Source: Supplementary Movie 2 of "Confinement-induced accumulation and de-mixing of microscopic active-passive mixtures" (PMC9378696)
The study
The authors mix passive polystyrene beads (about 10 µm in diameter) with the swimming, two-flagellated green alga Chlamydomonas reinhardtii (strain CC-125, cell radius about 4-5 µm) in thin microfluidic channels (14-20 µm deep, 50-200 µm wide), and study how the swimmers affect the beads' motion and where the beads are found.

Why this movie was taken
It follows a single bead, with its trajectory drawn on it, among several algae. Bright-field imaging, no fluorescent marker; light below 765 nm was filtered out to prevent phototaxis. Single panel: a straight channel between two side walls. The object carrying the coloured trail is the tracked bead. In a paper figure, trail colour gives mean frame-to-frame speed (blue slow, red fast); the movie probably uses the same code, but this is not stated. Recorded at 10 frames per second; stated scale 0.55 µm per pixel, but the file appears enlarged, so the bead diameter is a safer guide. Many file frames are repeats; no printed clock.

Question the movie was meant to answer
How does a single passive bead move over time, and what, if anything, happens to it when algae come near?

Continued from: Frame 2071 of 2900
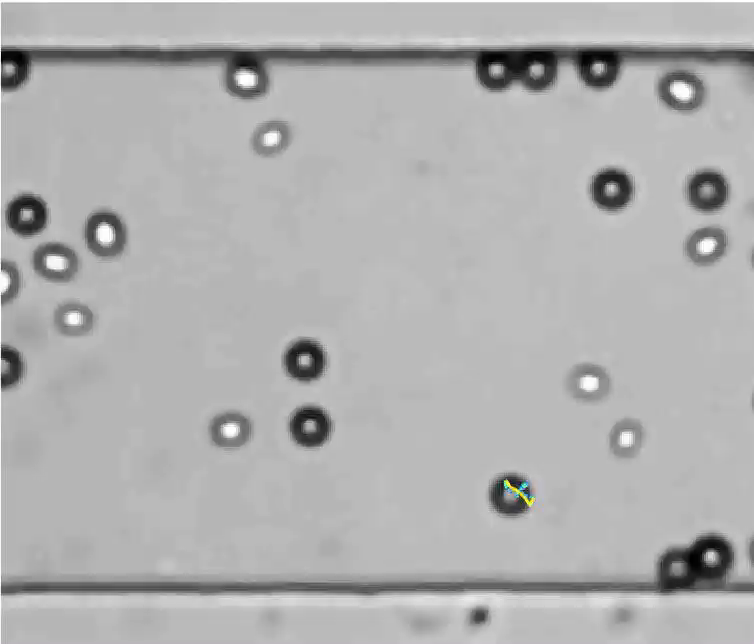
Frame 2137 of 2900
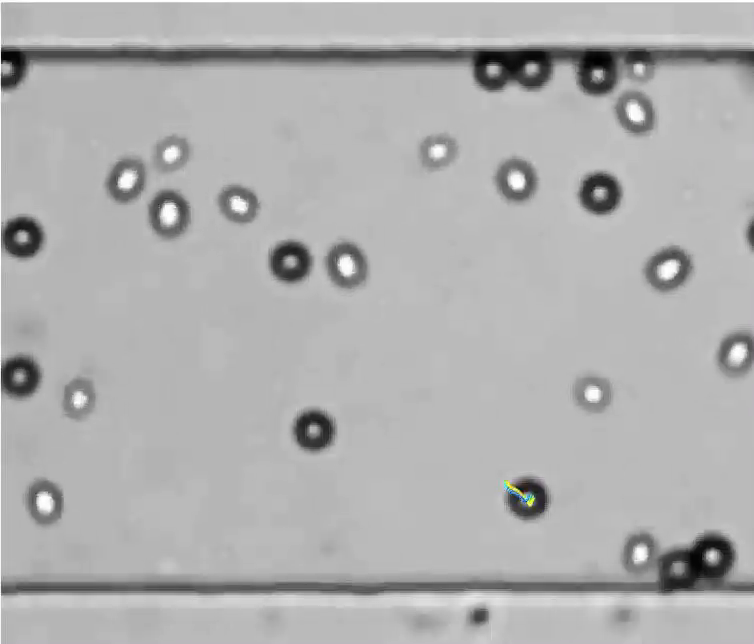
The algae give two contrasting outcomes: a sustained push in mid-channel and a slow creep of the tracked bead. That bead moves about 0.45 diameter (4-5 µm) along the channel in small steps, with no alga closer than about 1.9 diameters. That is probably too far for thermal motion. The combined flow of passing or lingering swimmers is a plausible cause.

In mid-channel, a faint alga wedges between two beads and initially opens their spacing from both sides. It then presses against the upper bead from behind as that bead travels about 2.6 diameters (26 µm) toward the upper wall. The advance stops once the cell swings to its flank, as expected for a push without inertia, while the other bead settles back. Later the pushed bead shifts sideways, away from a cell beside it.

An alga also passes between the two free beads; one moves over a diameter toward the edge of view, and the other shifts and returns. The lower pair resists another touching cell.

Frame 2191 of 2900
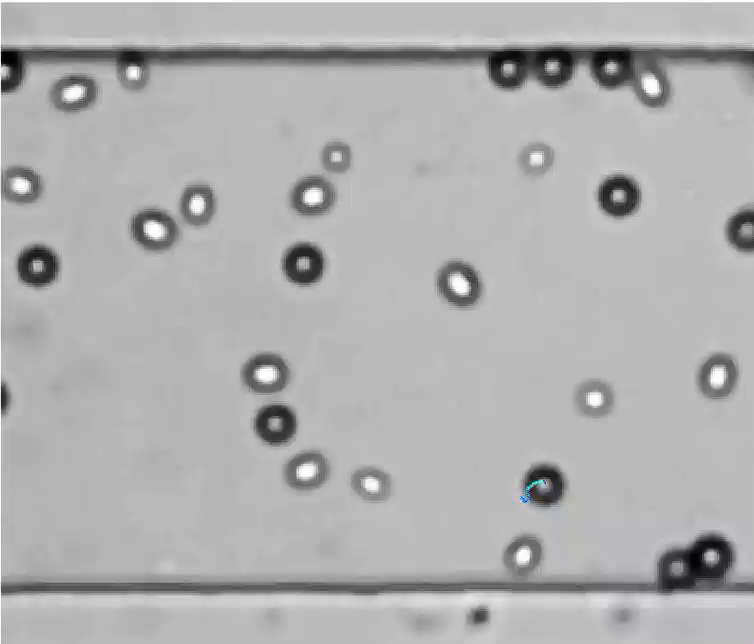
The algae move the beads here by more than pushing from behind. The tracked bead creeps, then takes its largest step away from the lower wall and along the channel, about 0.5 diameter (5 µm) overall. Meanwhile an alga follows that wall the opposite way and passes no closer than about 0.7 diameter. Flow around the swimmer or an unresolved stroke is therefore more likely than body contact.

The lower mid-channel bead jumps about 0.9 diameter as one cell apparently swims past it in the opposite direction and another sits near its mid-channel side. Displaced fluid or a glancing contact could explain this. By contrast, at the end away from the fixed pair an alga comes against a bead's inner side and the bead moves out of view, fitting a push.

At the upper wall, the beads slide up to half a diameter toward the end where algae sit, which also rules out a simple push from them.

The lower pair remains fixed. Stuck beads cannot test for bulk drift, but free beads moving in opposite directions argue against a uniform one.

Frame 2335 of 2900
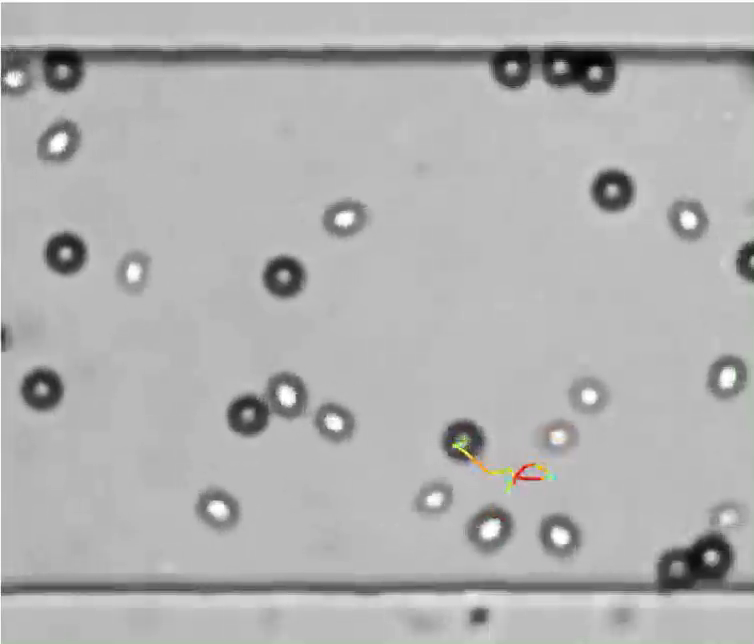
The algae turn the tracked bead's slow creep into fast alternating moves that now add up. A cell comes within about a quarter diameter of its mid-channel side and crosses to its front, and the bead jumps back along the channel by about one diameter (10 µm) between successive recorded frames, roughly swimming speed at 10 frames per second. Another cell passing under it at about half a diameter sends it back, closing a loop only about 0.25 diameter from its start. It then shifts back again by about 1.2 diameters as two algae crowd its mid-channel side, one within about 0.3 diameter. A further oblique step carries it away from the lower wall while several cells sit on its wall-facing and trailing sides. The net shift is about 2.4 diameters (24 µm), though the path is more than twice as long.

The upper mid-channel bead first moves about a diameter sideways as algae pass within about 0.7 diameter. As a faint one then touches its flank, it moves about 1.2 diameters directly away, the clearer evidence of pushing.

At the upper wall, the end bead closes on its row after a cell touched its outer side, and at the end away from the fixed pair another bead slides along with an alga behind it. The lower pair stays fixed.

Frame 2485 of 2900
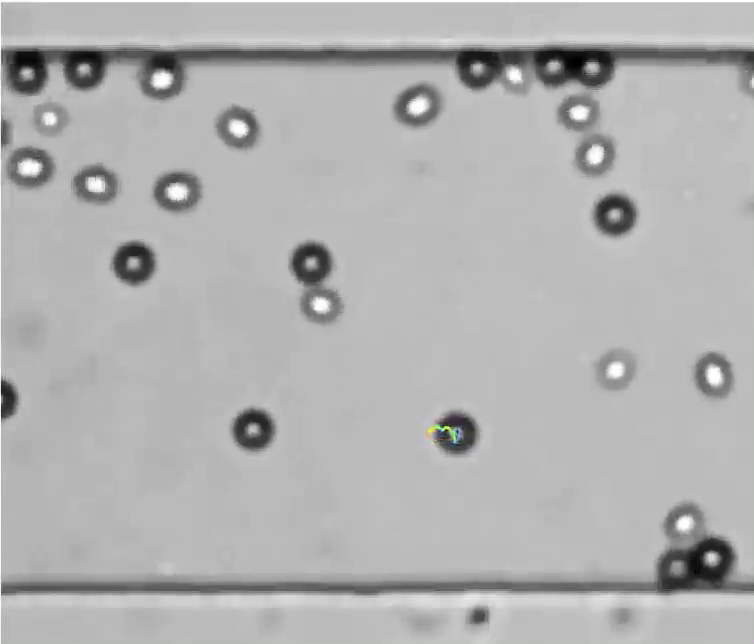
The tracked bead is carried out and almost fully back by a run of close visits, then settles once it is left alone. At first a faint alga overlaps its outline yet the bead makes only a loop about 0.3 diameter wide, so that cell may lie at a different depth. A faint alga then closes on its wall-facing side, and the bead moves about 0.65 diameter (6-7 µm) along the channel, with the cell almost touching its trailing, wall-facing flank, as a moving contact push would produce. The bead next returns about the same distance as a cell within about half a diameter moves round from its wall-facing to its trailing side and leaves. It goes toward that cell, so drag in its wake is a guess. With algae then well over one diameter away, mostly two to three, it only jitters and creeps, a useful quiet comparison. Its net shift is about 0.35 diameter.

At the end away from the fixed pair, an alga touches an interior bead, which moves directly away. The bead's path turns obliquely toward the upper wall as the contact shifts round its flank, strong support for pushing. It gains about 1.7 diameters overall, despite a late partial retreat.

At the upper wall, the row packs briefly, then a faint alga wedges in, driving the end bead about 0.8 diameter off while the adjoining pair barely moves. The lower pair resists another lingering cell.

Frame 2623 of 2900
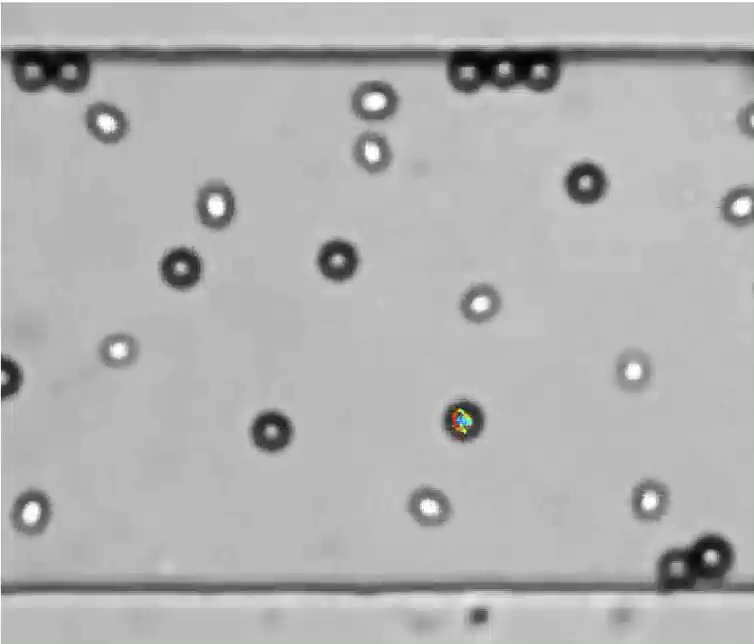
The tracked bead stays almost idle until two brief visits stir it. For most of the interval no alga comes within a diameter, and it creeps only about 0.3 diameter. One cell then crosses its mid-channel and trailing sides at about 0.3 diameter, moving it little. A second passes from its leading to its wall-facing side within about 0.2 diameter and jolts it about 0.6 diameter (6 µm) toward mid-channel, away from the cell, but about half is lost at once. The fast trail that turns back within its own outline records this. The net shift is only about 0.35 diameter (3-4 µm).

A mid-channel bead farther from the fixed pair is driven harder. It shifts about one diameter toward the upper wall with an alga just behind it, fitting a push. An alga then crosses its upper-wall side within about 0.3 diameter, and the bead swings about 1.3 diameters obliquely back, partly away from that cell, as a push or the displaced fluid could do.

At the upper wall, the wedged alga leaves, and the three beads close up and slide together with a cell at their trailing end. They stay packed once it has gone, so continued pressing is not needed to hold the row. The lower pair stays fixed as its lingering visitor departs.

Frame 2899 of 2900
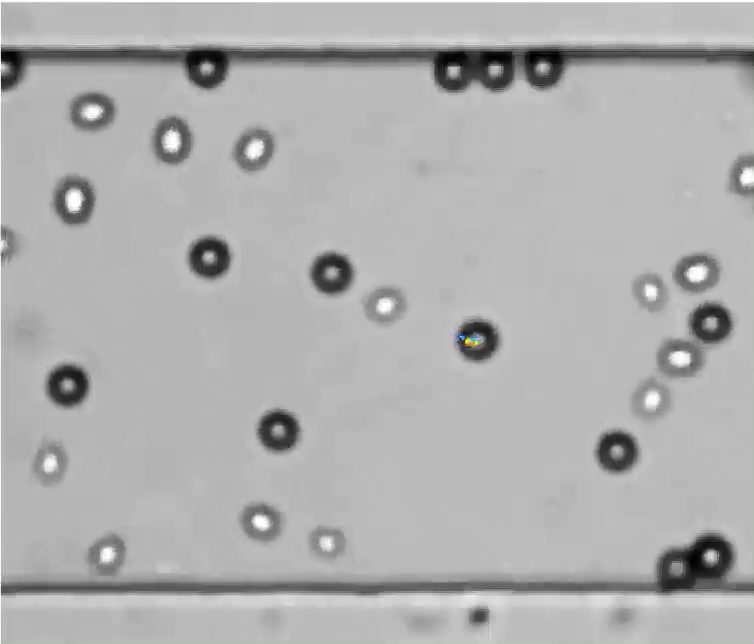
One alga gives the tracked bead one of its larger excursions, and this time much of the gain survives. A first cell within about 0.4 diameter nudges it about half a diameter. Then an alga closes on its wall-facing side and stays within about 0.1-0.15 diameter over some six recorded frames, sliding round to its leading side, as the bead sweeps about two diameters (20 µm) toward mid-channel along an arc. The bead keeps moving away from the cell, so the arc fits a contact push whose contact point moves. With the cell on its mid-channel side, it is set back about 0.8 diameter, then nearly stops as cells keep away, ending about two diameters closer to mid-channel.

Near the fixed lower pair, a bead enters view and an alga keeps almost touching it as it is driven about three diameters inward and then round toward the lower wall. At the upper wall, an alga wedges between two beads. One slides about 3.4 diameters along the wall, initially with that cell almost touching its trailing side, lifting briefly off the wall before returning. Another interior bead shifts away from one alga, then travels about three diameters the opposite way with another behind it.

The lower pair never moved, so it is probably stuck. Throughout, the tracked bead alternates quiet jitter with encounter-driven jumps, and is never seen reaching a wall.

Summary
Chlamydomonas cells supply nearly all the motion in this channel, and the beads respond mainly while a cell is close. With flagella unresolved, the forcing is inferred from cell position and bead path. The tracked bead jitters near its start, then jumps about 1.5 diameters as two algae brush past (by frame 169). Most later encounters cause loops and partly cancelling steps, with longer excursions around frames 727, 853, 2335 and 2623–2899 and a slow creep before 1063. When cells stay away (late in 1063, 2485) it nearly stops. In the best examples (727, 853, 1273, 2623–2899) one alga stays almost in contact through the move, often sliding round the bead so that its path curves. Other moves go past or toward the cell (169, 541, 2485), so flow or entrainment probably contributes. It ends roughly 5.9 diameters (59 µm) from its start, far less than its path length.

Elsewhere, algae free, deliver, slide, pack and split beads at the upper wall, and break up interior pairs. The lower pair never moves and is probably stuck. File frames repeat; if five make one recorded frame, as the swimmers' steps of up to about 9 µm suggest, the movie lasts nearly a minute.

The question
For this one bead, the movie answers it well. Motion is intermittent: quiet jitter broken by jumps of about 0.5–2.5 diameters. Between recorded frames, every one of the 57 steps longer than 3 µm came with an alga within one diameter, and 51 with one within half. The typical step falls from nearly 3 µm at near-contact to about 0.2 µm when the nearest cell is over three diameters away. Proximity alone is not sufficient, since a cell 0.4 diameter away in 1633 barely moved the bead. Slow creep can occur with no cell within 1.9 diameters (2137). One bead, with no algae-free control in this movie, cannot separate contact from flow or give transport statistics. Nor does it show wall capture: the tracked bead comes within about half a diameter of the lower wall but never reaches it.

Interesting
Cells often round a bead in near-contact instead of bouncing off (853, 1273, 2899), and beads often slip back as a cell leaves (1969, 2071, 2485). Rare close entrainment dominates the transport of much smaller particles by this alga in other work (PMC4992151); here bead and cell are similar in size, so body contact may matter more. The rounding and reversals are clear, but the cause is a guess. High-speed imaging of flagella with flow tracers, alongside flagellar mutants with altered beating, could test it.

Some algae stay in place, one beside a bead pair that turns (1849–1969). A cell held by a surface with beating flagella could act as a local pump: in 10 µm-deep chambers, squeezed cells almost stop yet keep beating and stir the fluid (PMC8758135). A trapped or immotile cell beside beads moved by others is the alternative. I am moderately sure of the stalling, unsure of pumping. Resolving the flagella and comparing surface coatings would help.

Most upper-wall beads slide along the wall without leaving, whereas the lower pair is fixed. Confinement and collisions may hold beads at walls without adhesion. I am fairly confident they are mobile, less so about why they stay. Algae-free controls, non-stick coatings and long tracks of many beads could measure arrival and escape rates.

